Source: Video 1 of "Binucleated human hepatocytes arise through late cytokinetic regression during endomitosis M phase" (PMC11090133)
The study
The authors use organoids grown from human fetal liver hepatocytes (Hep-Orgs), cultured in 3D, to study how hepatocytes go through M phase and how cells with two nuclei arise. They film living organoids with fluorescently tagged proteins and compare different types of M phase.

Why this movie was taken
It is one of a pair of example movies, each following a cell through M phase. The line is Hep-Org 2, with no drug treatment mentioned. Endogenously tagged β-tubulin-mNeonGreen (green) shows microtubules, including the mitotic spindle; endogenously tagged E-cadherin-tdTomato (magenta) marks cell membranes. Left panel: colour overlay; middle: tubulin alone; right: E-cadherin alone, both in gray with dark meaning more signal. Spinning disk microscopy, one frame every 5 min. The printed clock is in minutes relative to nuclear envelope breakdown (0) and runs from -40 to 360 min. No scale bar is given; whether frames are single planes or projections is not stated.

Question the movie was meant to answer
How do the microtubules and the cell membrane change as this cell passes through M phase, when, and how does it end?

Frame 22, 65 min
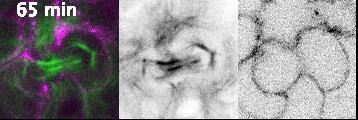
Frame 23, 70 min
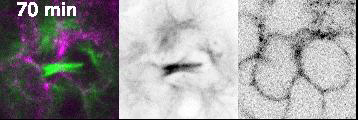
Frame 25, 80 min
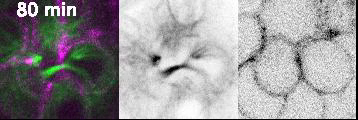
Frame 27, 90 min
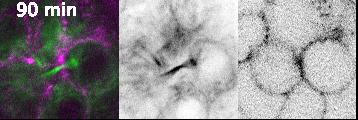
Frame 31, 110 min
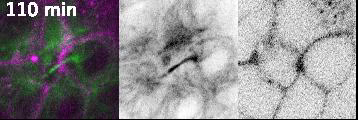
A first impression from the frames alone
Sister centrosomes appear to behave differently: one joins the bridge while the other starts at an outer junction. Seen: between 75 and 85 min the larger daughter's polar array moves to the new boundary and compacts beside the bridge. By 100-110 min it is continuous with the bridge end as a hooked strand. At 80 min the smaller daughter's focus sits at her outer E-cadherin junction, then becomes a rod and a diffuse patch that drifts only modestly toward the boundary. Established: centrosomes can move toward the bridge late in cytokinesis, and hepatic cells can form apical surface at the division site. Inference: the sisters may differ in centrosome age or in timing of polarisation, with one daughter starting the future canaliculus first. Alternatively, the array only overlaps the bridge in this view.

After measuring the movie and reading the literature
One microtubule hub nears bridge; sister remains unclear
In one dividing human liver cell, one daughter's microtubule hub moved to the new boundary and met the bridge, while the other's slower path is uncertain and its 'outer junction' position comes from overlaying different depths.

After division, the microtubule hubs of the spindle poles often travel from the far ends of the daughters toward the new boundary. The first reader proposed that here the sisters differ: one joins the bridge, the other starts at an outer junction. What can be tested is one division with both foci visible. Centriole, age and apical markers are missing, so the proposed causes are untested.

The first half holds. The larger daughter's array moves from 31 to 14 px from the boundary between 75 and 85 min and stays. Tubulin joins it to the bridge in 6 of 6 frames from 85 to 110 min, above all background peaks tested. Before 85 min and at 115 min the link is not above background. Whether it is contact or overlap in a two-slice projection remains open.

The smaller daughter is less clear. Her focus goes from 27 to 19 px by 85 min, back to 23, then 15 px at 110, but the readings at 115-120 min are 22-24 px and the signal after 95 min is weak. The trend is significant only if those last frames are dropped. Her link to the bridge beats background in 1 of 6 frames. So a lasting approach is not established, and neither is equal arrival; a real difference between sisters remains possible.

Her 'outer junction' start is not supported. In the grey E-cadherin panel the focus lies on background, inside the cell. The bright spot is only in the overlay, which shows different depth. Fig. 2A shows the same division: at 01:15 the merge has the left focus inside the cell without bridge or right array, while the two-slice tubulin projection has all three. With slices 4 um apart, I infer that the foci differ in depth. This nearly meets the first reader's own refutation criterion.

Video 2 resolves one focus, which nears its boundary but not the bridge, so 0 of 1 other movies tests the comparison.

The paper does not score this in the passages and figures viewed. Elsewhere it is known: the older centrosome usually moves first (PMC8933627), one, both or no daughters send centrioles to the bridge (PMC2893098), and MDCK centrosomes move inward in Matrigel (PMC13553070). Only the cell type would be new.

Verdict: one hub relocates as known elsewhere; the sister contrast is partly a depth effect and otherwise unresolved. The authors' original 12-slice stacks would settle depth; centrin and age markers would settle cause.

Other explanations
1. Real sister asynchrony, from centrosome age or chance, about 0.3. For: right arrives in 10 min and docks, left does not clearly do either; oldest goes first in 80% of HeLa and 61.5% of zebrafish cells. Against: depth offset, one division, weak late left signal. Age as the specific cause: untested, about 0.1.

2. One daughter starts the future canaliculus first, about 0.03. For: centrosomes move to the future apical site in MDCK cells. Against: nothing here marks apical membrane; untested.

3. Left focus held at a pre-existing junction at another depth, about 0.1. For: 4.5 px from the overlay spot at 75 min, 7-8 px at 80, 90 and 100 min. Against: 11-14 px at 85, 95, 105, 110 min; clear of the membrane in the Fig. 2A merge.

4. Right array merely overlaps the bridge in projection, about 0.3 for the 'joining' claim. For: two-slice projection. Against: continuity in 6 of 6 frames at 85-110 min, above every background peak.

5. Foci without centrioles: cannot be excluded.

These overlap, so they do not sum to 1.

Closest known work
Nearest: PMC8933627 (opened, passages): the oldest centrosome moves to the bridge first, sometimes followed by the youngest (80% HeLa, 61.5% zebrafish). Same: one hub at the bridge before the other. Differs: age identified, many cells, other cell types.

PMC2893098 (opened, passages): centrioles reach the bridge from one, both or neither daughter by cell line (HeLa 5/16 one, 3/16 both; KP-7.7 0/12). Same: one-sided arrival. Differs: centrin label, not hepatocytes.

PMC13553070 (opened, passages): in MDCK cells in Matrigel centrosomes move from outside to inside of the two nuclei toward the future apical site. Same: direction, 3D culture. Differs: kidney cells, apical markers.

PMC7062744 (bridge and lumen; abstract only); PMC3866089 (asymmetric apical inheritance in hepatocytes; abstract only).

Left as new: only the cell type, one human hepatocyte organoid division.

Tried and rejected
Rejected: stage drift as the cause; green bleed-through as the overlay spot, since the spot stays at 115-130 min after the green focus fades; panel shift, best 0-1 px.

Withdrawn from my first draft: 'both hubs end at similar distance'. Adding 115-120 min removes the left trend (p=0.41), and the left focus is matched or exceeded by 1 of 11, 1 of 13, 1 of 12 and 2 of 14 background peaks at 95, 100, 115 and 120 min. The right focus is also matched or exceeded at 100 (1 of 13) and 120 min (2 of 14).

Limits: p-values come from one series of serially dependent frames, so they are descriptive. Video 2 detection jumps from 80 min and was not used after 75. The daughter outlines in a check are approximate. I matched figure panels to movie frames by eye, and the figure's 01:15 panel looks like the 80 min frame, so its time label may be off by one frame.

